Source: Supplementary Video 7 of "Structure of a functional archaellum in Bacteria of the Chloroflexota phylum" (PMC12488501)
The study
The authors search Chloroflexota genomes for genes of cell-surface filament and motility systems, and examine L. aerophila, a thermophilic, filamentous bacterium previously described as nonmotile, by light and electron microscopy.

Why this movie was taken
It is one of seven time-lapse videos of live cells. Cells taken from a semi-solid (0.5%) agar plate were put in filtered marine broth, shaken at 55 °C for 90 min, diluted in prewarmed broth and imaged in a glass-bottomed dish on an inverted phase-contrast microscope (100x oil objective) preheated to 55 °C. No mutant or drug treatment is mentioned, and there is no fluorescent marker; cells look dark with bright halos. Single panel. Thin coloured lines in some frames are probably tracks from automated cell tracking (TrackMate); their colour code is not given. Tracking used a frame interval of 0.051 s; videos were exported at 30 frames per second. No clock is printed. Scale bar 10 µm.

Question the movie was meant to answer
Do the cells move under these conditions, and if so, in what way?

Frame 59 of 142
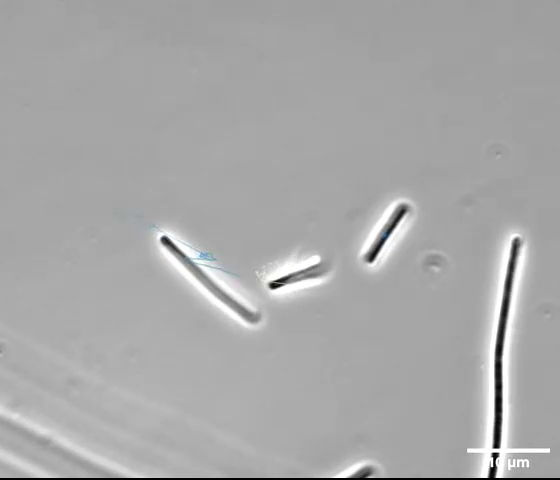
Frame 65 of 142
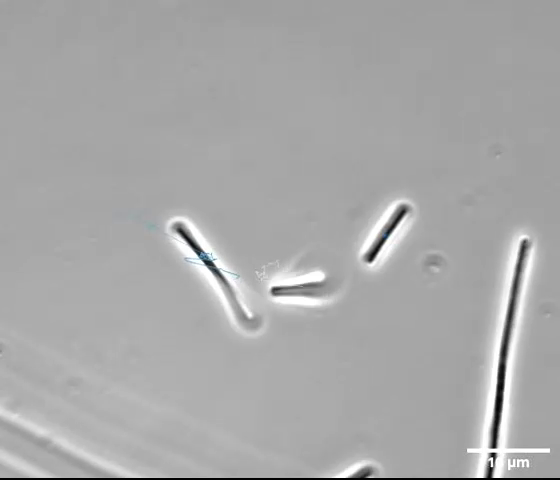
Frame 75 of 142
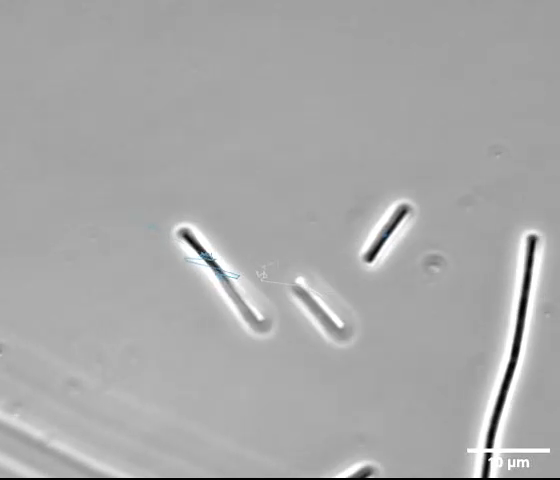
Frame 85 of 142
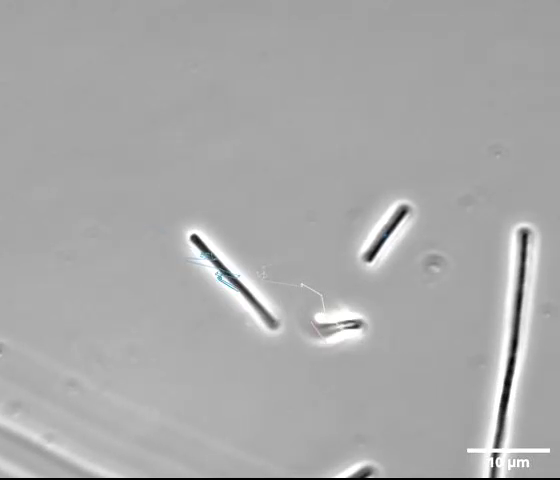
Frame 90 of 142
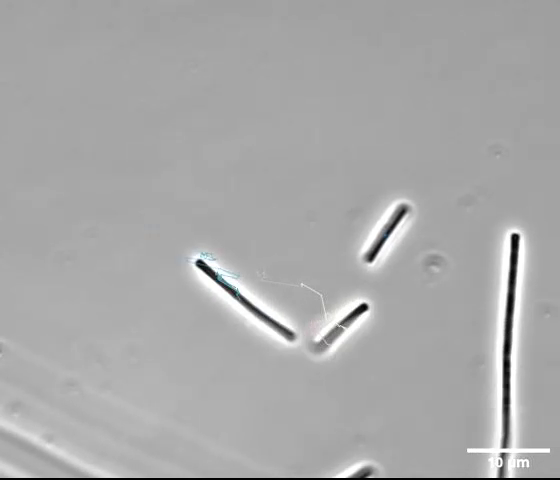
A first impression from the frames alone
The long rod keeps travelling after the filament stops advancing, so a flow shared by both cannot explain all its travel. Seen: the filament's free end slides about 5-6 µm along its length by about frame 57-59, then shows almost no further lengthwise advance. Over frames 57-142 the long rod's midpoint travels roughly 18 µm more, with the same pole leading. From about frame 105 the filament tip moves back sideways by roughly 3 µm, while the long rod goes about 9 µm the other way. Subtracting the filament tip's whole net displacement (about 6 µm) leaves roughly 24 µm for the rod, pointing near its mean heading. Inference: this supports self-propulsion in a species described as nonmotile more strongly than the earlier notes allowed. Limits: the filament's far end is hidden and could be anchored, and flow speed varies with height above the glass.

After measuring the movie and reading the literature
Drifting or swimming? Rod outruns a filament
One rod-shaped bacterium keeps travelling after a neighbouring long filament stops advancing, but the only other free rod in the clip goes about as far the same way, so this clip alone cannot separate swimming from fluid drift; in another clip of the study one rod does drive itself along its own turning axis.

The test that would settle this, tracer beads or killed cells at the rod's height, cannot be run on the movie. What follows concerns one long rod, one short rod and one filament.

The first reader argued that because the long rod goes on after the filament stops, shared flow cannot explain its travel. The measurements are right. Fitting both mobile rods in every frame gives 18.0 µm for the long rod over frames 57-142, against 0.8 µm net for the filament tip. From frame 105 the tip slips back 3.2 µm while the rod goes 8.9 µm the other way. A stuck rod moves less than 0.1 µm. Rod minus tip is about three standard errors in x.

The inference is weaker. The short free rod travels 17.5 µm over the same frames, also down and right; the difference between the rods is under one standard error, though imprecise. Its mean motion is more across its body than along it, as for something carried. One uniform drift fits both rods; adding axial speeds gains only chi-square 3.2 for two parameters. Against that, the long rod's mean motion is strongly axial, and it outran the short rod early on (z 1.8). But its axis stayed near its direction of travel, so its swimming speed is undetermined (3.1±2.2 µm/s). The filament is long and partly hidden; its stopping need not mean the water stopped.

In SV1 the same test does find a swimmer. One rod turning through 293° keeps one pole leading at 4.4±0.6 µm/s beyond its own drift; this survives letting drift change with time and beats every time-shifted control. That is 1 of 26 segments. The other 25 together are borderline (p about 0.05). Assuming one uniform drift per movie, 6 of 9 SV1 segments, 2 of 11 in SV6 and 0 of 2 here exceed three standard errors. SV4 and SV6 share one recording. Downward travel in 23 of 26 segments hints at background drift, but the segments are not independent.

The paper already claims active swimming, citing this movie. I found no drift correction or killed-cell control in the searched text, and no motility plot in Fig. 4 or the supplement. Work on B. subtilis in hot water met the same problem and counted only cells moving against thermal drift.

A side issue deserves checking. The paper's 10.46 µm/s resembles the frame-to-frame speed here (10.2), whereas net speed is 4.15. Steps are uncorrelated and roughly five times too variable for Brownian motion at 0.051 s, with wide scatter. Raw timestamps would decide.

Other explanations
1. Self-propulsion of the long rod. For: axial mean motion above; SV1 shows that cells of this culture can do it. In SV1 one rod turning through 293° moves with one pole leading at 4.4±0.6 µm/s after its own drift term (delta chi-square 57.6); 4.4-5.2 µm/s when drift may change over 2-6 time blocks (delta chi-square 13-52); a time-shifted-axis null reaches at most 24.7; no axis flips (viewed). Against: the same test gives 3.1±2.2 for the long rod and 0.2±1.5 for the short one, and is decisive in only 1 of 26 segments. About 0.55.
2. Uniform flow shared with a free filament. Against: rod minus tip z about 3. About 0.1.
3. Flow varying with height, or a held filament. For: cells go in and out of focus; filament end hidden; 23 of 26 segments go down and 17 of 26 right. Against: recording-level drift is only moderately supported, SV1 (1.5±1.3, 2.9±1.1), SV4-6 (1.0±0.6, 1.8±0.5) µm/s; the earlier Rayleigh p of 5e-6 is inflated by repeated cells and a shared recording; no tracer. About 0.6 as a substantial part.
4. Brownian motion alone. Theory (assumed viscosity) about 2 µm rms in 7 s against 30 µm; even with the measured step sd (0.51 µm) the axial mean is z = 5.1. Excluded for the long rod's net travel. The short rod's axial z is only 0.9.
5. Stage drift or tracking artefact: excluded by the stuck rod.
Rivals 1 and 3 can both hold.

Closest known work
Nearest: PMC12488501 (source, passages opened): same movie and swimming claim; no rod-versus-drift test found. PMC9069135 (opened, passages): Bacillus subtilis at up to 84 °C; thermal currents carried non-motile and killed cells, and where drift was strong only cells moving counter to it were counted; same problem and remedy, different organism. PMC13319060 (opened, passages): L. aerophila envelope follow-up; cites the swimming result, no new tracking in the passages found. PMC13747009 (abstract only): gene distribution. Left as new: only the caution that one free rod matches the other, and the unverified speed issue in the novel case.

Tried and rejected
Plain thresholding merged the touching rods; a joint capsule fit was used, whose first version returned nothing. Step correlations of rod with tip or short rod were inconclusive. SV4 and SV6 as independent controls: rejected. An SV5 overlap with SV6 was suggested by small strips but not settled. The pooled same-direction statistic as proof of flow: rejected (not independent). "Everything is passive drift": rejected by one SV1 rod. Without that rod the other 25 segments gain chi-square 37.7 for 25 df (p about 0.05), so the own-drift test does not show swimming for the rest.

